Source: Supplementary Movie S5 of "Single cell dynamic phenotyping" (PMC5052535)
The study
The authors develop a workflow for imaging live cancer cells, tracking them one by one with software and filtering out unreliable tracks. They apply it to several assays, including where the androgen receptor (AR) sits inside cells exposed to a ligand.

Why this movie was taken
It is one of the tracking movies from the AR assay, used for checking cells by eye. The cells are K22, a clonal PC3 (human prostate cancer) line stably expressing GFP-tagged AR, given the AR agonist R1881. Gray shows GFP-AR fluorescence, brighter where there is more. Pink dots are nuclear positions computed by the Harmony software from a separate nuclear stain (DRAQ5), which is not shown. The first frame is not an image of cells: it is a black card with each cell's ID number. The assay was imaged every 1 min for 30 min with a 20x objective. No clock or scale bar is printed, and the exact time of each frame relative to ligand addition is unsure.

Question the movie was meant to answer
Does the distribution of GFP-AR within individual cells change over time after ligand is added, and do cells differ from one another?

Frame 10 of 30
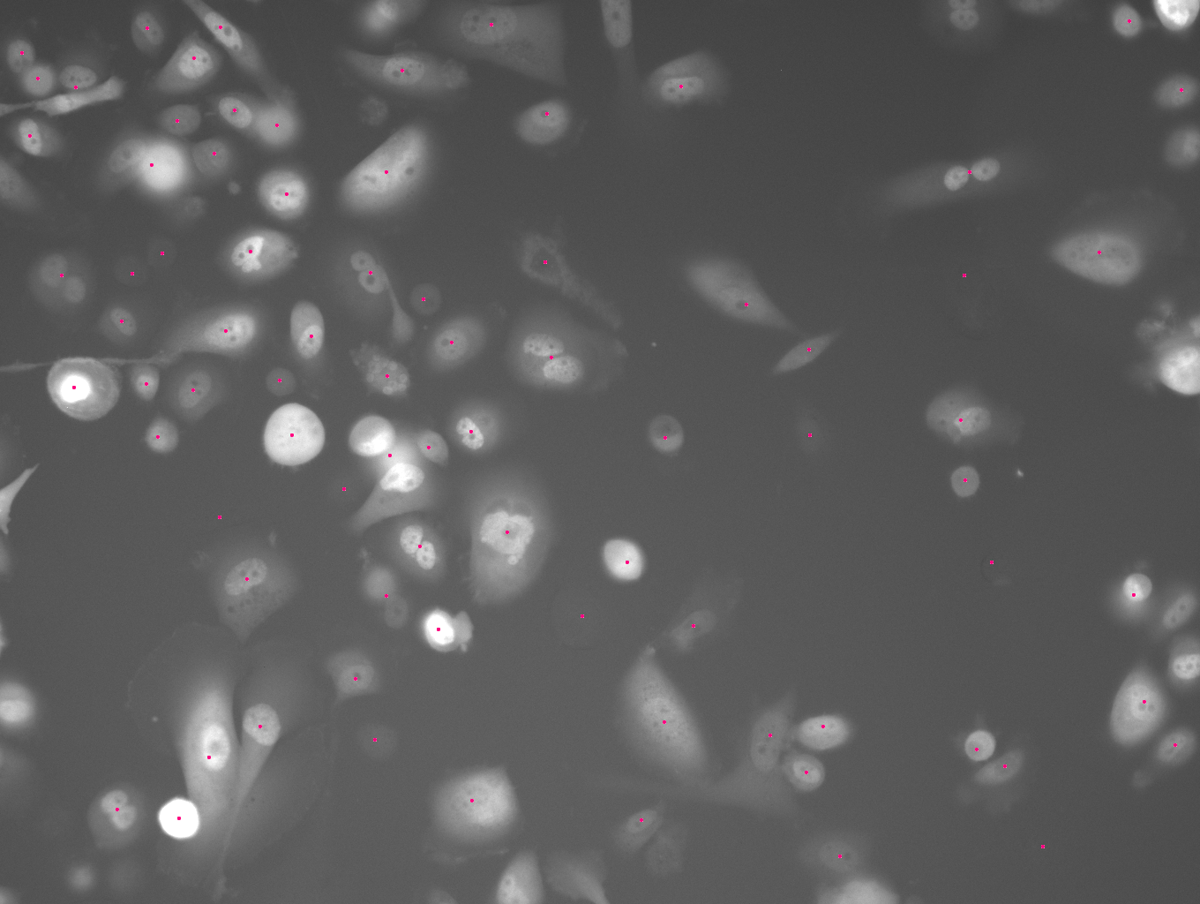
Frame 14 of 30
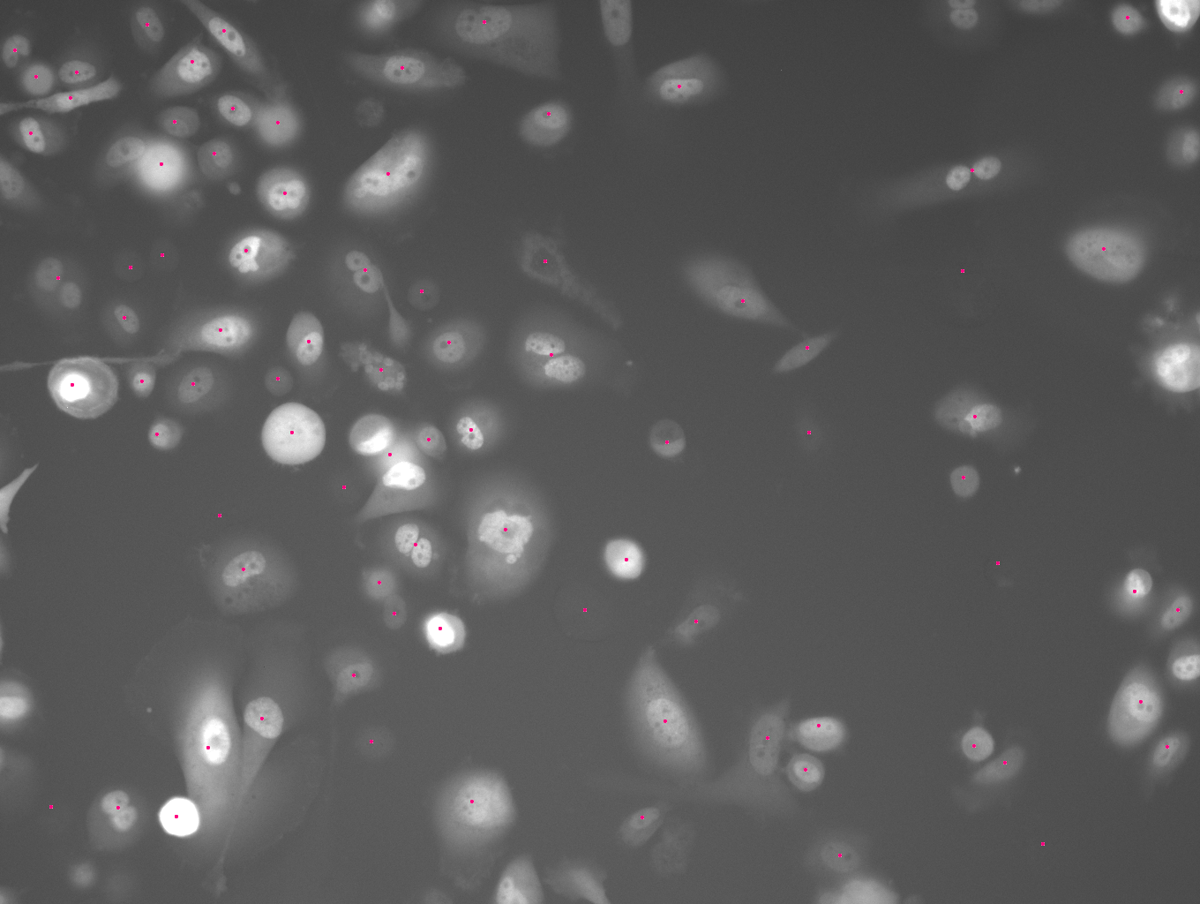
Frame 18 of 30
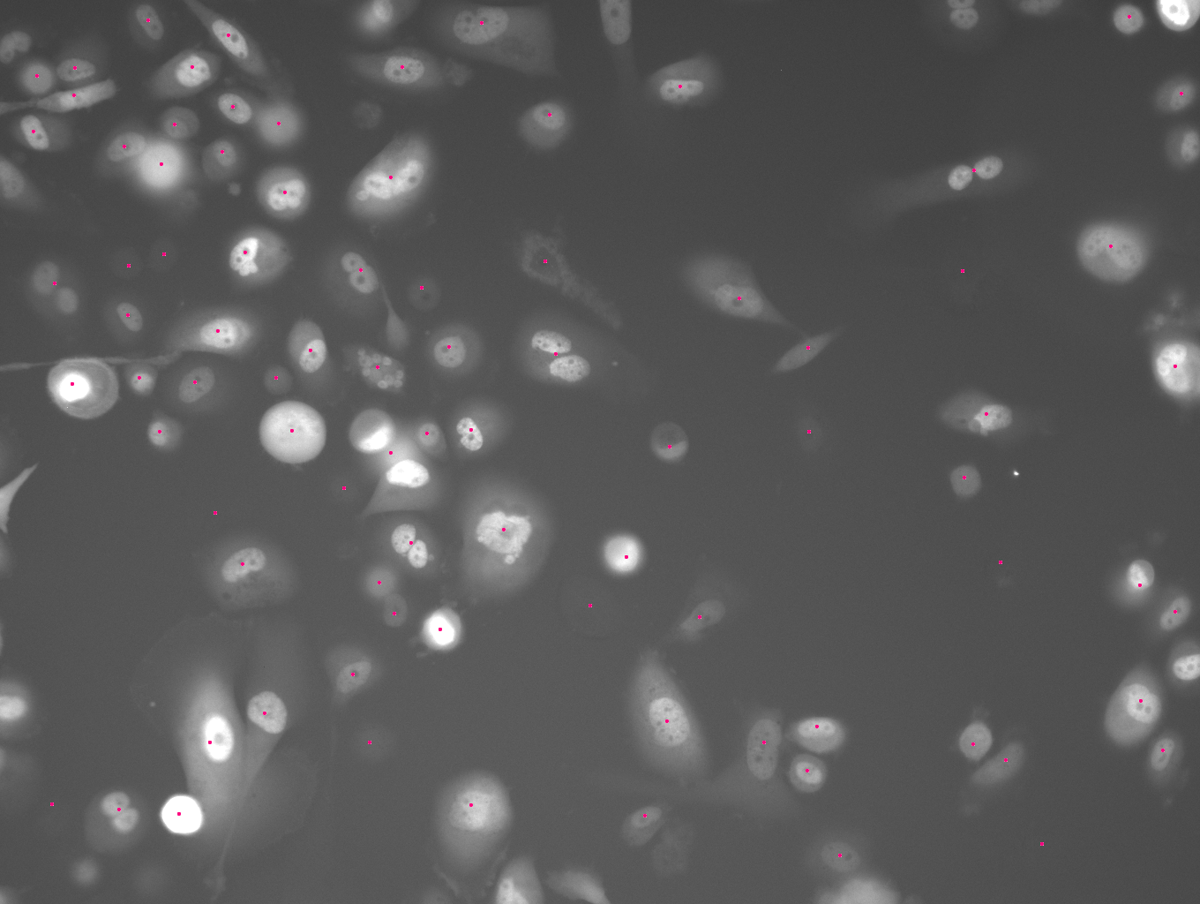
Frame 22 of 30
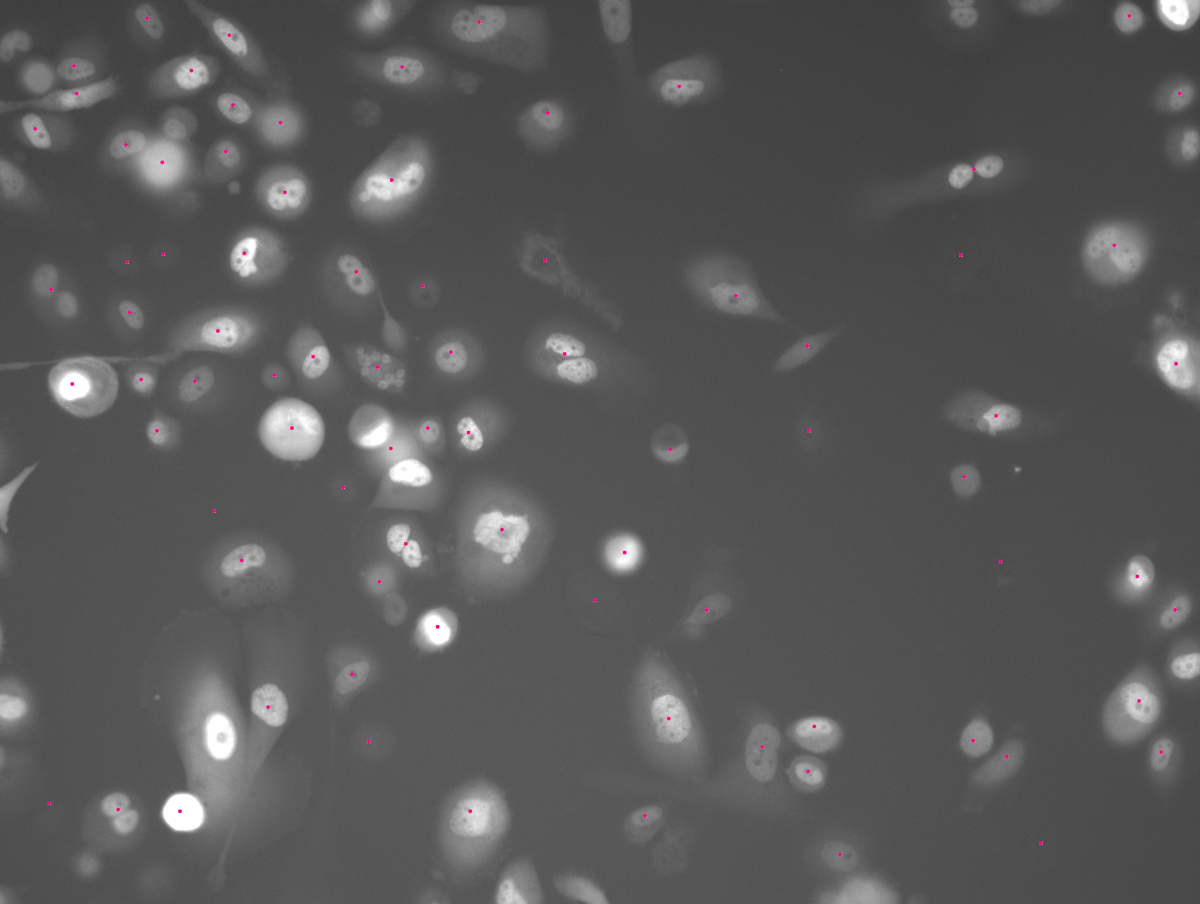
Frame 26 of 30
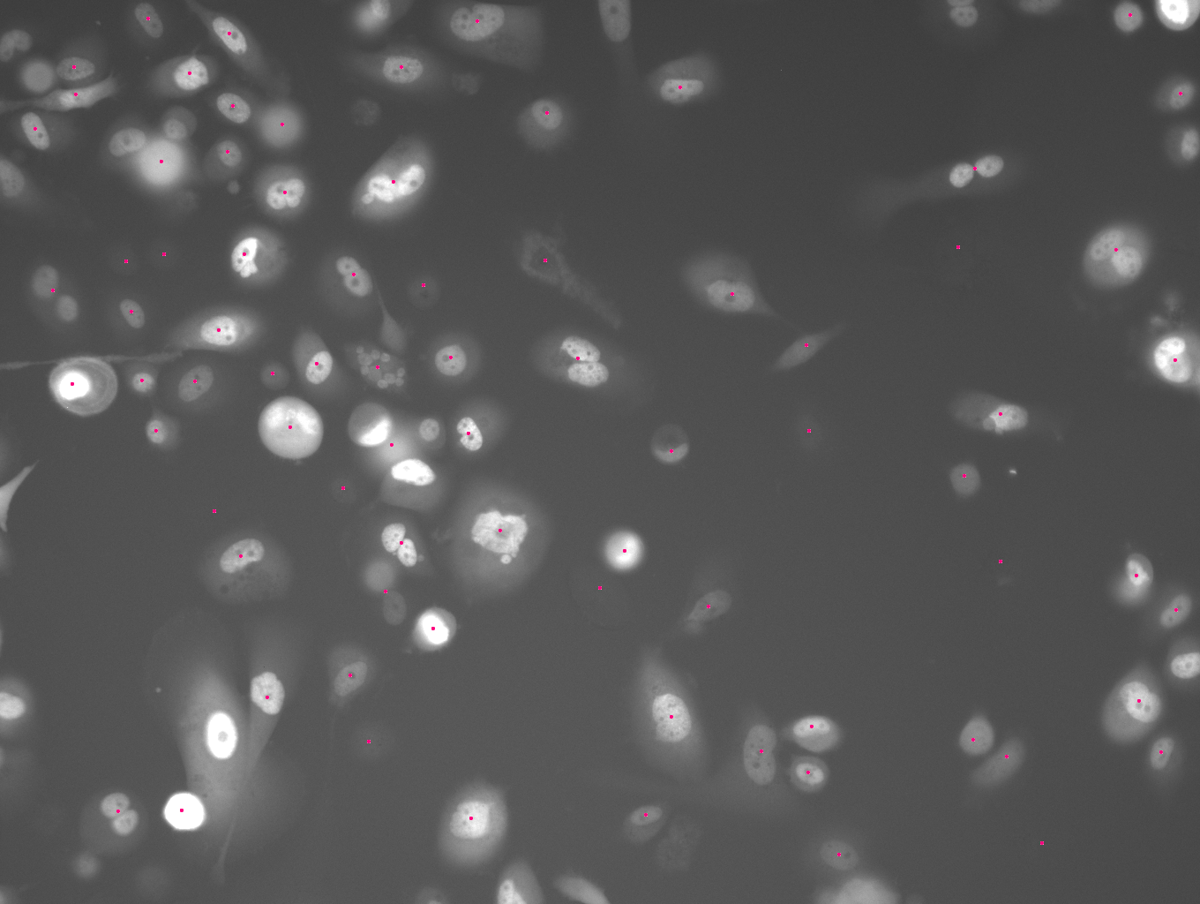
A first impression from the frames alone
Small round bodies beside the multilobed nucleus also hold GFP-AR, as import-competent micronuclei would. Seen: one or two small round bodies lie just outside the lower edge of the lobed nucleus. They are clear from about frame 14 and stay brighter than the cytoplasm around them as it dims. Established: micronuclei are common in aneuploid cancer cells, and many have defective envelopes or poor import. Inference: if these are micronuclei, hormone-driven AR import could report which have working pores and envelopes. Blebs, vesicles or nuclear lobes joined out of plane would look similar.

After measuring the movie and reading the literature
Small bodies beside nuclei can gain androgen receptor
In a prostate cancer cell given hormone, a small round body beside the large lobed nucleus gains androgen receptor at nearly the same pace as the nucleus, as a small extra nucleus with working import would, but no DNA image of this cell was available to prove what it is.

What cannot be tested comes first. To call the body in cell 52 an import-competent micronucleus one needs DNA in it, no bridge to the main nucleus, an envelope marker and a no-ligand control. None is in these files, so the identity is inferred.

The observation is correct. Androgen receptor waits largely in the cytoplasm and enters the nucleus after hormone. Beside cell 52's large lobed nucleus sits a round body about a fifth of its diameter, present in 29 of 29 image frames. It is there from frame 2 and only becomes conspicuous later. A much smaller bump lies in the gap. The body's contrast over nearby cytoplasm rises from 18 to 72 units while the nucleus's rises from 11 to 83. The body itself gains signal (84 to 111) while cytoplasm falls (66 to 39), and a same-sized patch of cytoplasm stays flat. So receptor accumulates; the body is not simply unmasked.

The best account is a nuclear compartment with working import. Cell 16 helps most: its side body begins darker than cytoplasm (-9.6, controls +2.6+/-0.7), as its nuclear lobes do, and ends brighter (+39.4). In movie S4 one mini-nucleus fills beside its main nucleus. Fig. 3d shows a DRAQ5-positive side body in a responding cell, so DNA-containing side bodies occur in this assay.

Other measurements went against it. I measured seven side bodies in five cells, chosen by eye. Three gained signal clearly with their nucleus. Two were weak: the tiny bump in cell 52, and cell 51's body, which stays at about 0.3 of nuclear contrast and may be partly glare. Two, both in cell 36, gained no contrast; the one checked lost signal (89 to 69). In cell 52 itself the body already had more contrast than the nucleus at frame 2. The DRAQ5-positive body in Fig. 3d holds little GFP. And the valley between body and nucleus is shallow, so a joined lobe remains possible.

The claim therefore covers three bodies in three cells, not micronuclei in general. I put a nuclear compartment at about 75% for cell 52 and a separate importing micronucleus at about 55%.

The paper pictures one such body but I found no description of any; its Supplementary Fig. S6 shows only population-level, ligand-dependent import. Import-competent and import-defective micronuclei are established with NLS reporters, most closely in PMC8605325. What remains new is a hormone-timed filling curve with the main nucleus as internal control: a new case of a known kind.

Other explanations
1. Connected nuclear lobe or bleb, filled by diffusion from the nucleus: about 20%. For: very lobed nucleus, shallow valley, tiny bump in the gap. Against: round outline; a dip remains in 6 of 6 profiles between f8 and f30. Not excluded.
2. Vesicle, autophagosome or AR aggregate: about 15%. For: brighter than cytoplasm at f2 and ring-like; cell 36's bodies are bright throughout without gain. Against: cell 52's body gains signal with the nucleus; cell 16's starts dark, though that is a different cell.
3. Unmasking by thinning cytoplasm: under 5% as the whole cause in cell 52 (body 84 -> 111). It is the better account of cell 36, where body signal falls 89 -> 69.
4. Focus, bleaching or display artefact: under 5%; cytoplasm control flat.
5. Glare from the nearby nucleus: matters for cell 51, whose body follows the nucleus at a constant 0.3 of its contrast; it does not explain the distinct bright peak in cell 52.

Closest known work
Nearest opened: PMC8605325 (passages). RPE-1 micronuclei scored with GFP-NLS and H3K27ac; 'almost all MN were able to import proteins', 52.1% intact at 24 h. Same: an import cargo reports micronuclear integrity. Differs: constitutive NLS cargo, induced micronuclei, mainly endpoint scoring. What is left as new: a hormone-triggered receptor giving a minute-by-minute filling curve for a side body and its own main nucleus, in 3 cells, without DNA confirmation.
PMC8080619 (opened): review; lagging chromosomes lack pores and non-core envelope proteins, with defective import.
PMC10322708 (opened): micronuclear pore and import defects linked to poor transcription.
PMC11446916 (abstract only): micronuclei and emerin in prostate cancer; the abstract opening mentions no AR import.
Searches for AR or steroid receptor entry into micronuclei found no match; weak evidence, open-access abstracts only.

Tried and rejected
Automatic tracking of cell 16 drifted as the cell turned; discarded in favour of positions read from enlarged frames. Cell 16's sign change by DoG alone was within cytoplasm scatter at f2, so I re-tested it with plane-corrected contrast, which supports it. Tested whether S5 cell 35 was the Fig. 3d cell: no matching body. Expected cell 36's many bodies to be a strong repeat; they went against it. A lag of body behind nucleus was dropped as unresolved. No census of side bodies was made; all were picked by eye, so 3 of 7 is not a frequency.

